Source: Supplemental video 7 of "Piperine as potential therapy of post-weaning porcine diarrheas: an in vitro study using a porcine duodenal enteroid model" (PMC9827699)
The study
The authors grow enteroids (mini-guts from intestinal crypt stem cells) from the duodenum of weaned piglets and use them to test what piperine, a black pepper alkaloid, does in processes linked to post-weaning diarrhea. In the swelling assay, 3D enteroids in Matrigel are pretreated for 1 h with piperine or a chloride channel inhibitor, then given a secretagogue; enteroid area is measured as a readout of fluid secretion.

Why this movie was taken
It is the vehicle control of the set using the E. coli heat-stable toxin STa (videos 7 to 12); these enteroids receive vehicle, with no toxin. Single panel, greyscale, with no fluorescent marker described; it looks like transmitted light. Imaged on a Cytation 5 reader, one image every 5 min; the printed clock runs from 0:00:00 to 3:00:00 (h:min:s). The paper gives playback as 5 frames per second. Scale bar 1000 µm.

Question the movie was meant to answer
Does the size or shape of the enteroids change over 3 h in vehicle alone, and if so, how?

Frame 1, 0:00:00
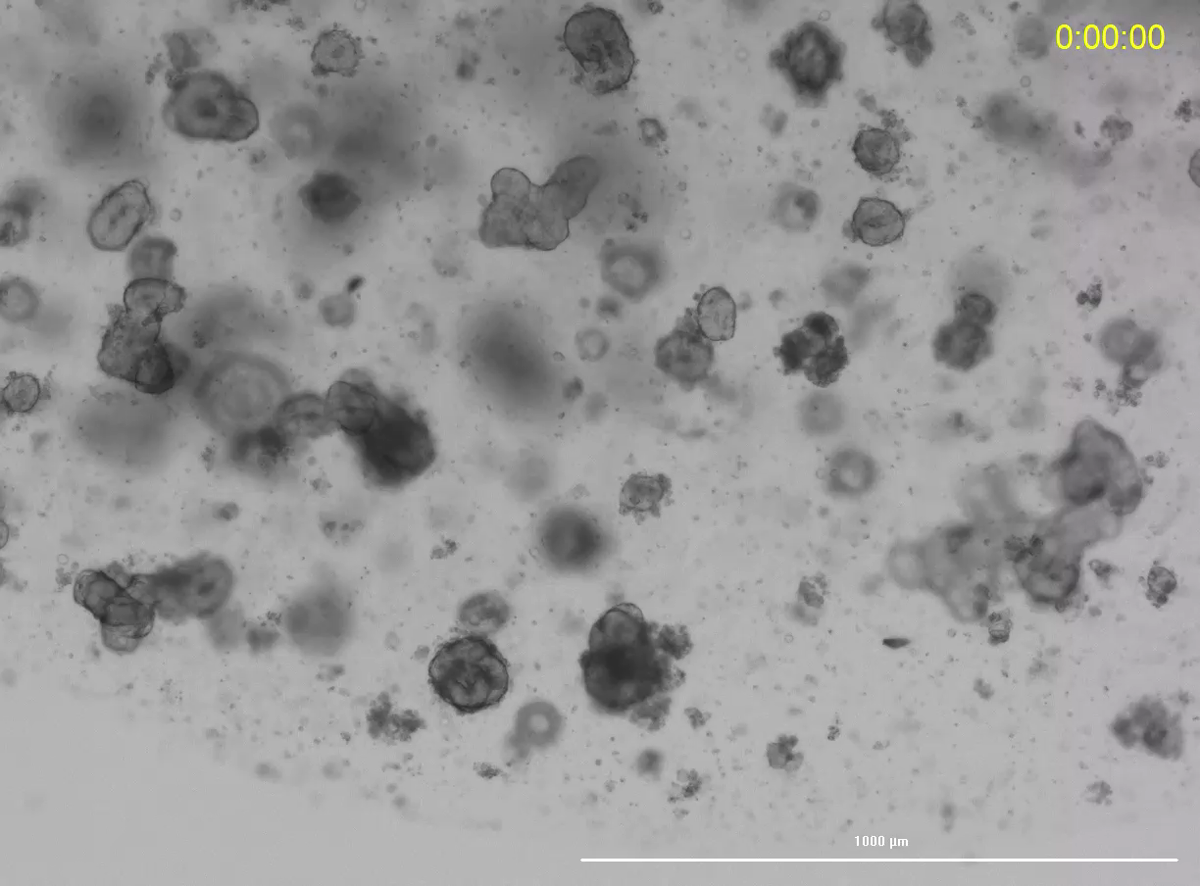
Each enteroid is a closed sheet of piglet duodenal epithelium grown from crypt stem cells, normally with its apical face toward a sealed lumen and its basal face against the Matrigel. In intestinal epithelium generally, NKCC1 loads chloride across the basolateral membrane and apical channels such as CFTR release it into the lumen; sodium and water follow, and because the lumen has no outlet, secreted fluid stretches the wall. STa drives this through guanylate cyclase C and cGMP, whose kinase opens CFTR [PMC3153287]. Here there is only vehicle, so the movie tests how far basal secretion, absorption, growth and wall movement change enteroid area on their own.

At time zero the culture is mixed. Small cysts and rounded enteroids roughly 65–130 µm across sit beside lobed or budded enteroids and clusters several hundred micrometres long, at different depths in the gel, so only those in focus have outlines that can be judged. Several cysts have a pale interior inside a distinct rim, consistent with a fluid-filled lumen, and one round enteroid has internal folds, which suggests a wall not fully stretched. The dense bodies are probably folded epithelium seen through several layers, or lumens packed with shed cells. Ragged clumps nearby are likely dying fragments. One frame cannot show whether any enteroid is secreting.

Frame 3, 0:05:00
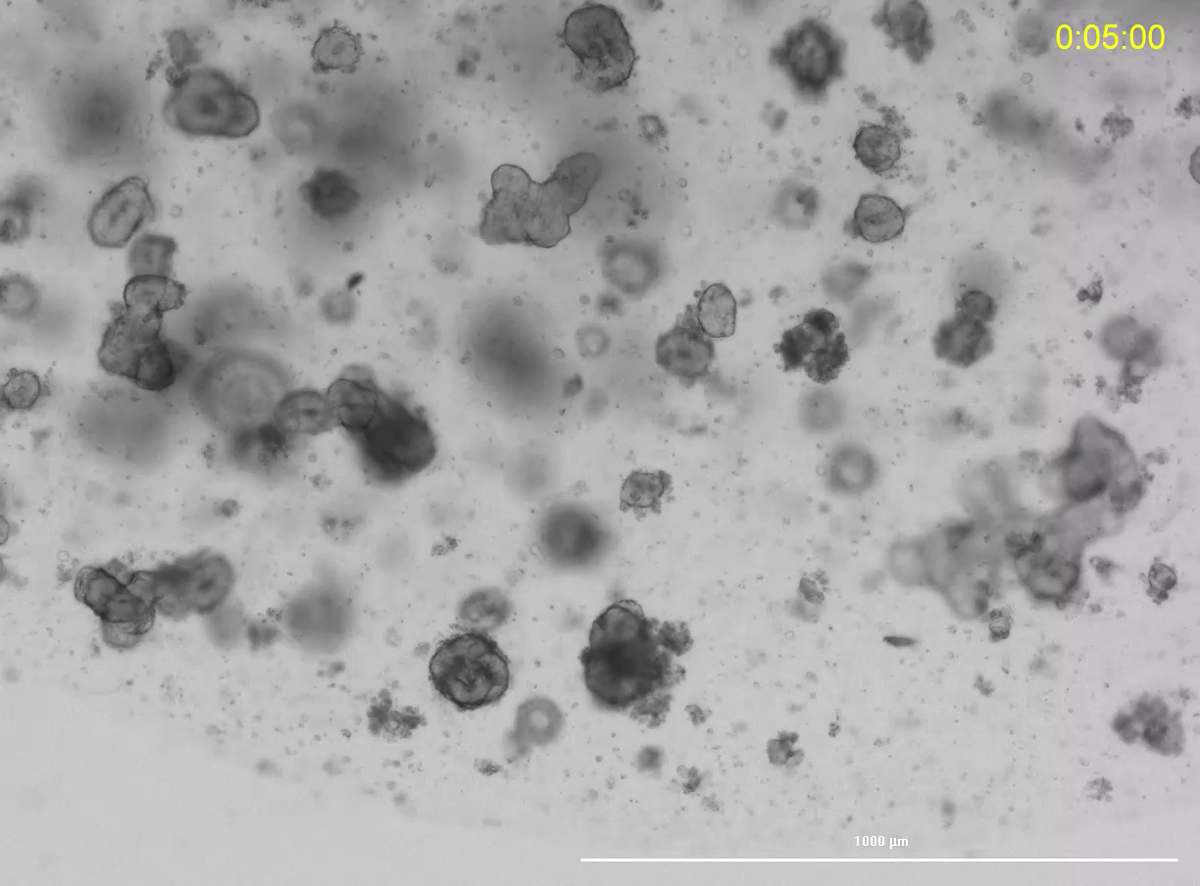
The enteroids hold their volume over the first 5 minutes in vehicle. Thin-walled cysts, lobed enteroids and dense bodies all keep their outlines, and the round enteroid with internal folds is the same width with its folds still in place, so no measurable net fluid has entered its lumen. The whole culture, debris included, moves slightly together and the background brightens. That points to settling of the gel or stage and a change in illumination or focus rather than to the epithelium, and the crisper or softer rims of some enteroids should not be read as wall thinning or thickening.

A steady size does not mean that transport is off: basal chloride secretion may be balanced by absorption, or be too slow to show in one interval. Five minutes is also short for growth by cell division to add visible area, so this frame serves mainly as a baseline.

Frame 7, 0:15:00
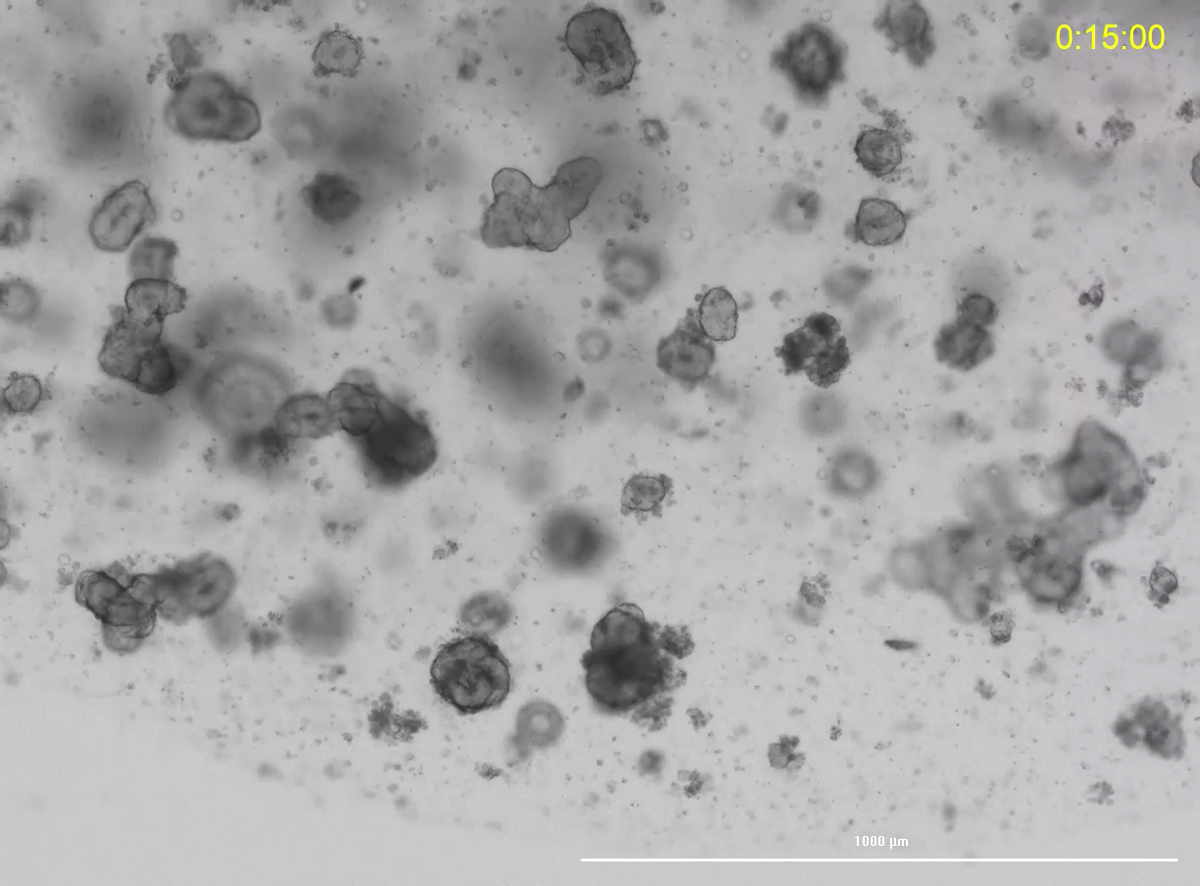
The enteroids still show no net swelling or shrinkage at 15 minutes in vehicle. The round, folded enteroid stays about 130 µm across and keeps its internal folds, while the nearby dense enteroid, the small cysts and the branched enteroid keep their outlines. The small shift is shared by enteroids and debris alike, so the gel or stage moved, not the epithelium.

The persistent folds suggest that this wall still has slack, so modest fluid entry could unfold it before the outline expands. Neither change is visible, which fits basal secretion being low or closely matched by absorption. The limit is sensitivity: in an enteroid this size, a 3% change in diameter is only about 4 µm but means roughly 9% more volume, so a slow gain could still go unseen. In other intestinal organoids, stimulated swelling often develops over tens of minutes, so the later frames are the stronger test.

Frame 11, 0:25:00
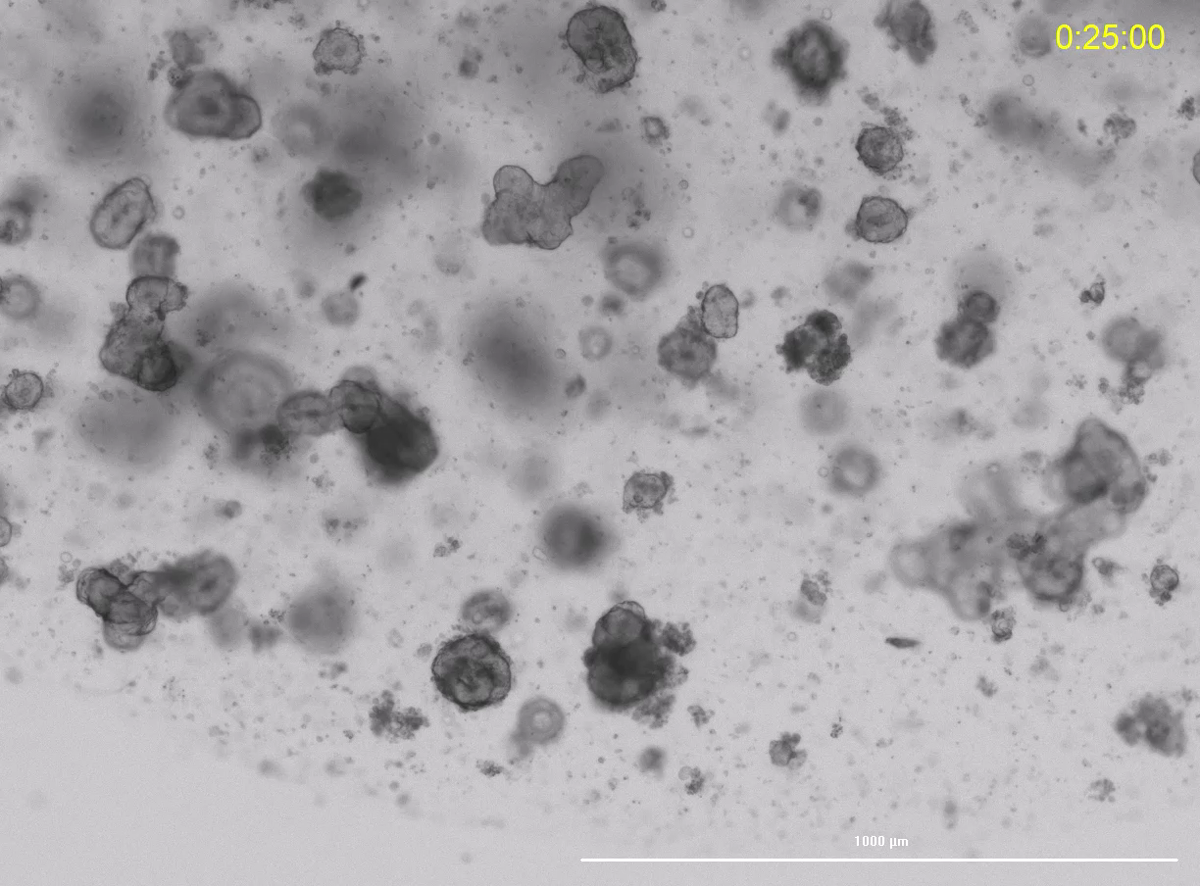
The enteroids are still holding their volume 25 minutes into vehicle, with no measurable swelling, collapse or new budding. The round, folded enteroid remains about 130 µm across. Its internal folds look more finely drawn, but the recording itself gains fine detail across the whole field in this interval, so the wall cannot be said to be unfolding. The thin-walled cysts and the branched enteroid also keep their outlines, and the small common displacement again includes the debris.

Because cysts, lobed enteroids and dense bodies all stay steady, there is no sign that one form is filling while another empties. The likely reason is that basal chloride and fluid secretion is small or offset by absorption and any leak back across the wall; size alone cannot separate these. The retained shapes also argue against a large osmotic disturbance from the vehicle, which would be expected to change many enteroids together within minutes.

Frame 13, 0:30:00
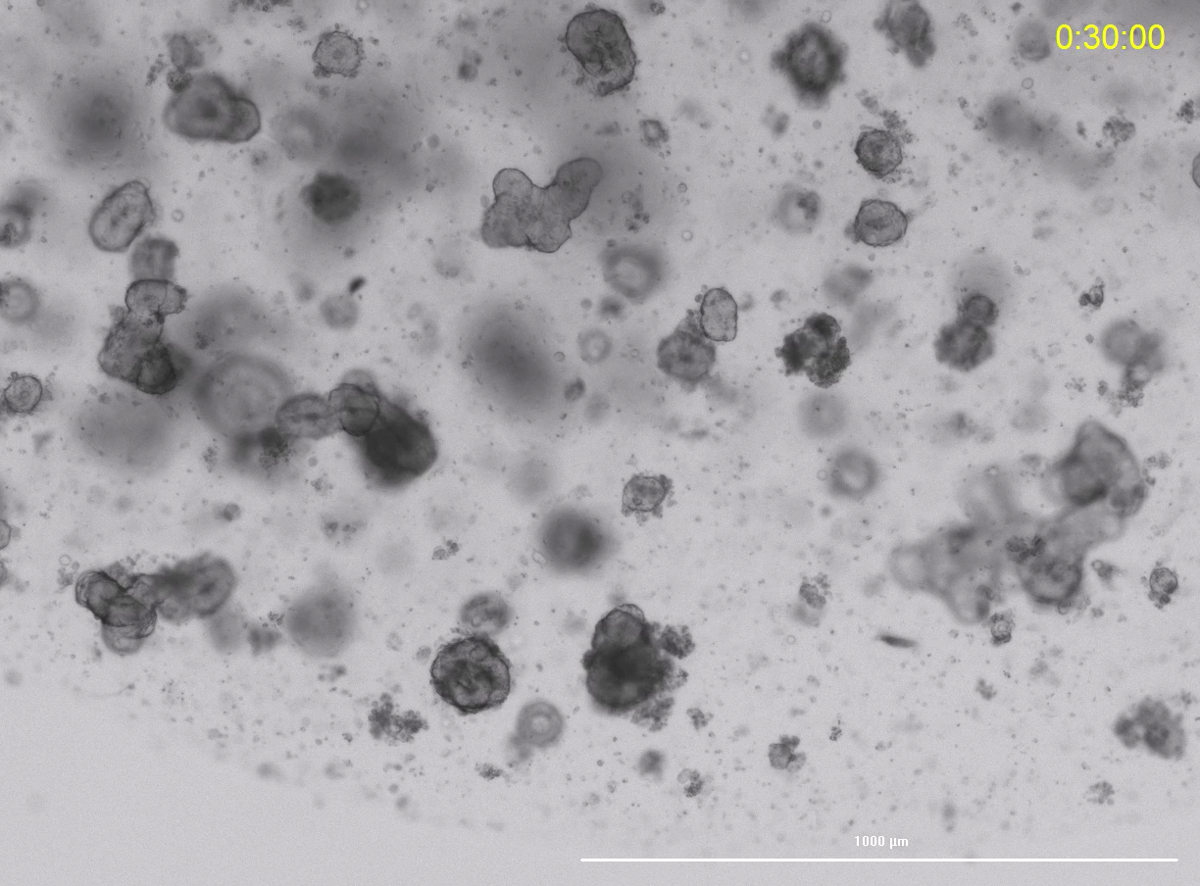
The enteroids reach 30 minutes in vehicle without measurable net fluid gain or loss. The round, folded enteroid is still about 130 µm across, and the branched enteroid keeps its lobes and the clefts between them. If fluid were building up under pressure, those clefts would be expected to round out along with the folds, so their persistence supports the earlier reading that basal secretion is low or balanced by absorption and leak.

Inside the folded enteroid the dark lines look slightly different while the outer wall stays put. Shed cells moving in the lumen or small wall movements could do this, but the recording is still gaining fine detail, so it does not show movement or secretion. Nor do the thin-walled cysts or dense enteroids visibly shrink or break up, so the tissue looks structurally stable so far, though shape alone cannot prove every cell is viable.

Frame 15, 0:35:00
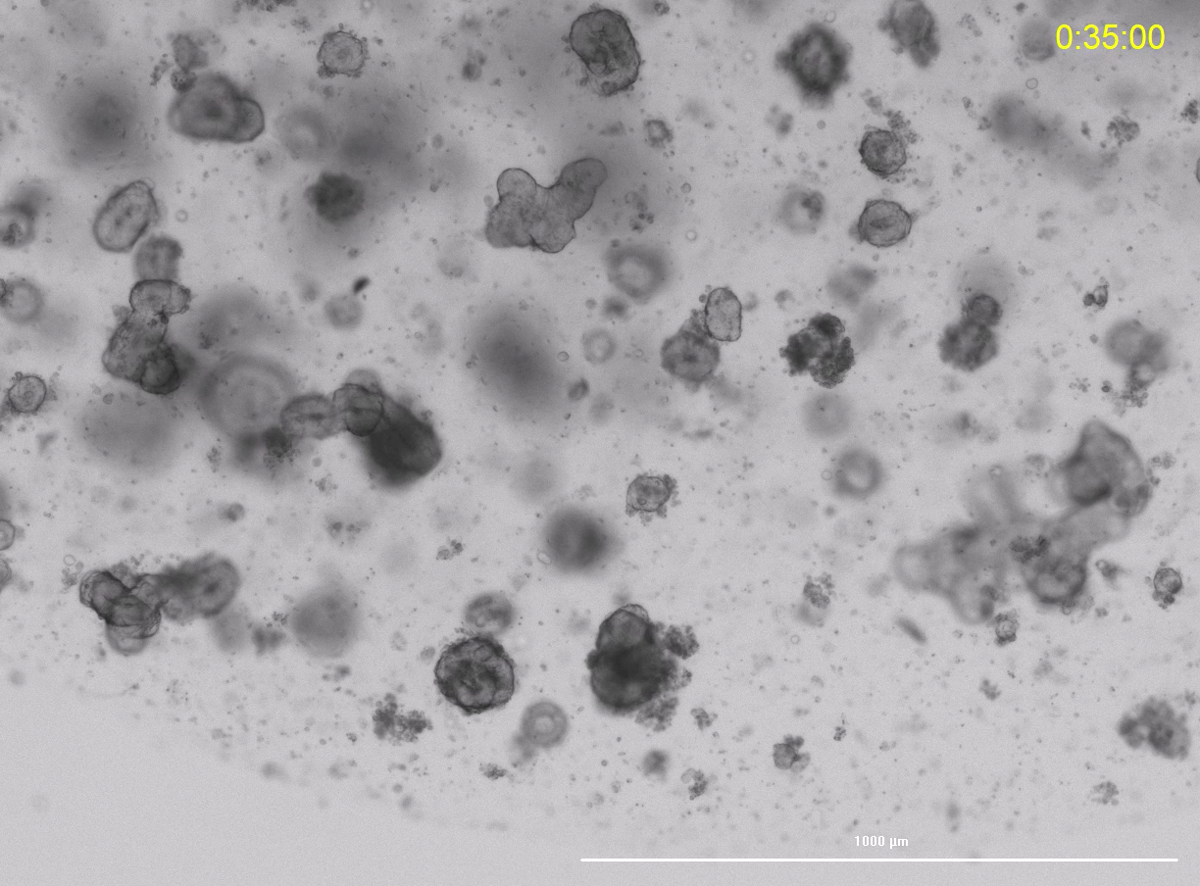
The enteroids again neither gain nor lose measurable volume between 30 and 35 minutes in vehicle. The round, folded enteroid remains about 130 µm across, the branched enteroid keeps its clefts, and the small cysts and dense enteroids hold their outlines, so basal secretion still appears low or balanced by absorption and leak.

The dark lines inside the folded enteroid look slightly sharper within an unchanged wall. The recording's fine detail is still rising a little, so this adds no evidence for moving luminal contents or for unfolding.

The enteroids and most fragments share one small displacement and keep their spacing, as expected if the gel holds them. One loose sliver near the large cluster moves separately, by about 30 µm, and turns by about 30°, so it is probably not firmly embedded; its movement says nothing about epithelial transport.

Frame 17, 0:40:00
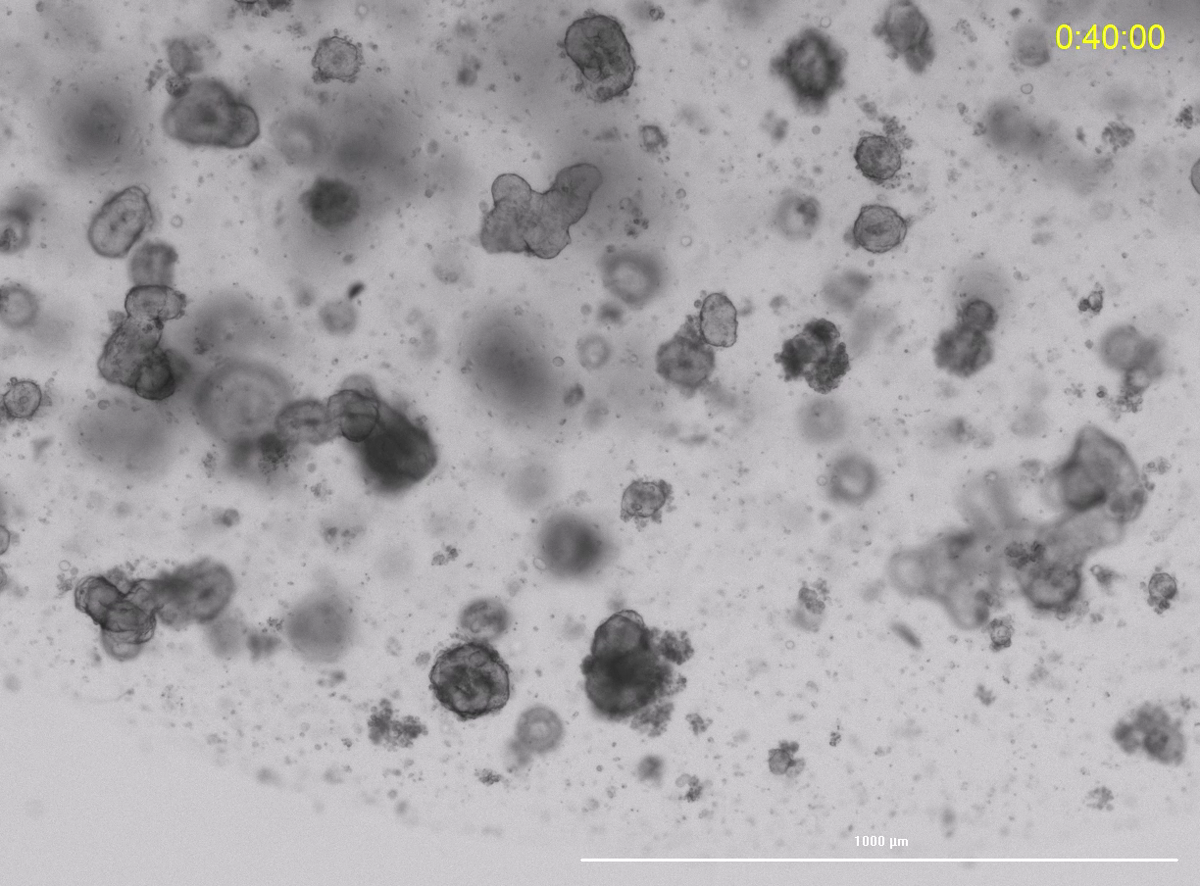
The enteroids still hold their volume at 40 minutes in vehicle, so any basal fluid secretion remains small or matched by absorption and leak. The folded enteroid stays about 130 µm across with its folds in place, the branched enteroid keeps its clefts, and the paired lobes of the dense enteroid beside it are unchanged. Neighbours keep their spacing as the culture shifts together.

The lines inside the folded enteroid differ slightly again, without progressive flattening. Luminal cells or small wall movements could contribute, but a focus change is equally possible, so the lines are not a measure of secretion. A slow fluid gain below the resolution of these outlines also remains possible.

The loose sliver near the large cluster now moves almost with the rest, so its earlier separate movement has not continued.

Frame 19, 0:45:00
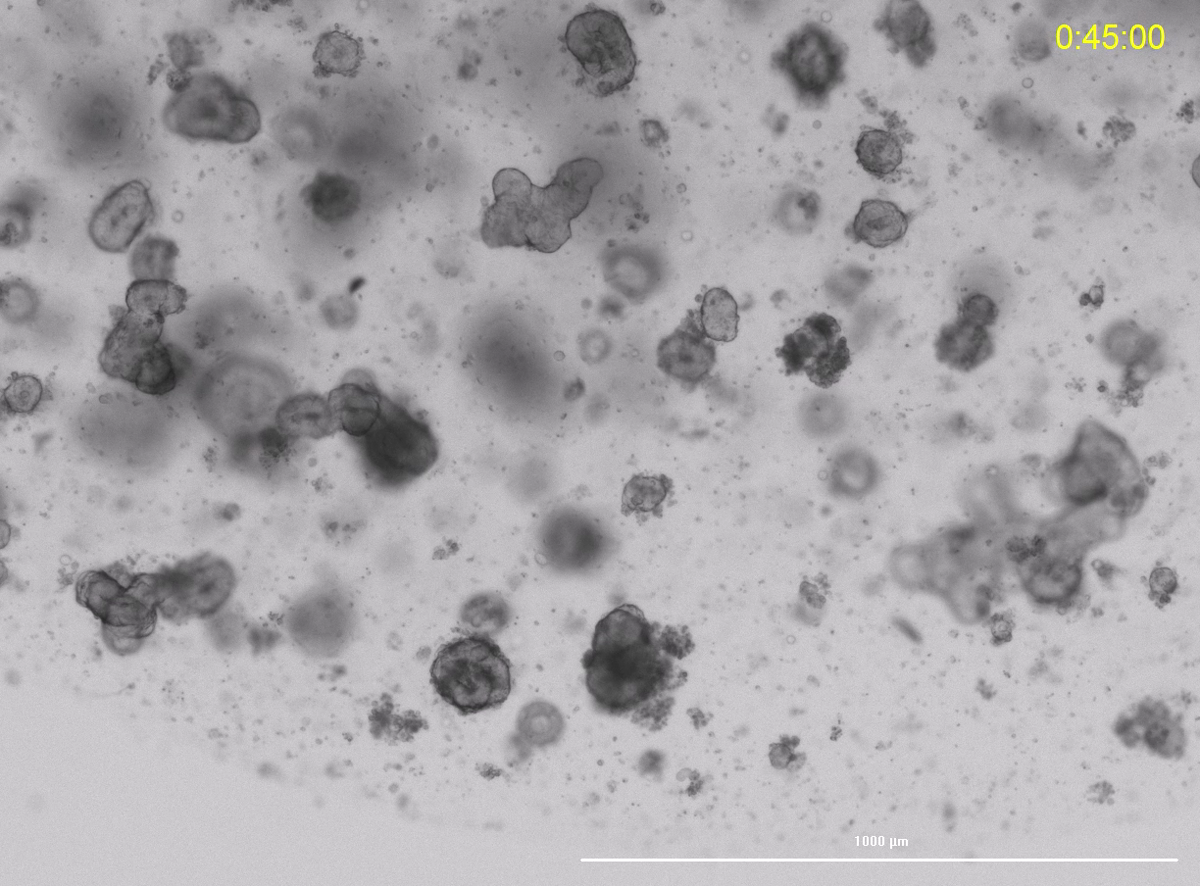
The enteroids stay at steady volume through 45 minutes in vehicle, so the duodenal epithelium still shows no net fluid secretion large enough to stretch its wall. The folded enteroid remains about 130 µm across with its folds present, and the branched enteroid keeps its lobes and clefts. The small cyst overlapping the large dense body also keeps its outline, with no rounding or collapse. Enteroids and debris again share one small displacement, so the gel or stage moved.

The lines inside the folded enteroid have changed slightly once more, without a consistent direction and within an unchanged wall, so they add nothing to the case for filling.

With no trend across this many intervals, basal secretion is probably either low or offset by absorption and leak. The absence of collapse also suggests that the epithelium is still holding whatever fluid its lumens contain, although tight-junction integrity is not measured here.

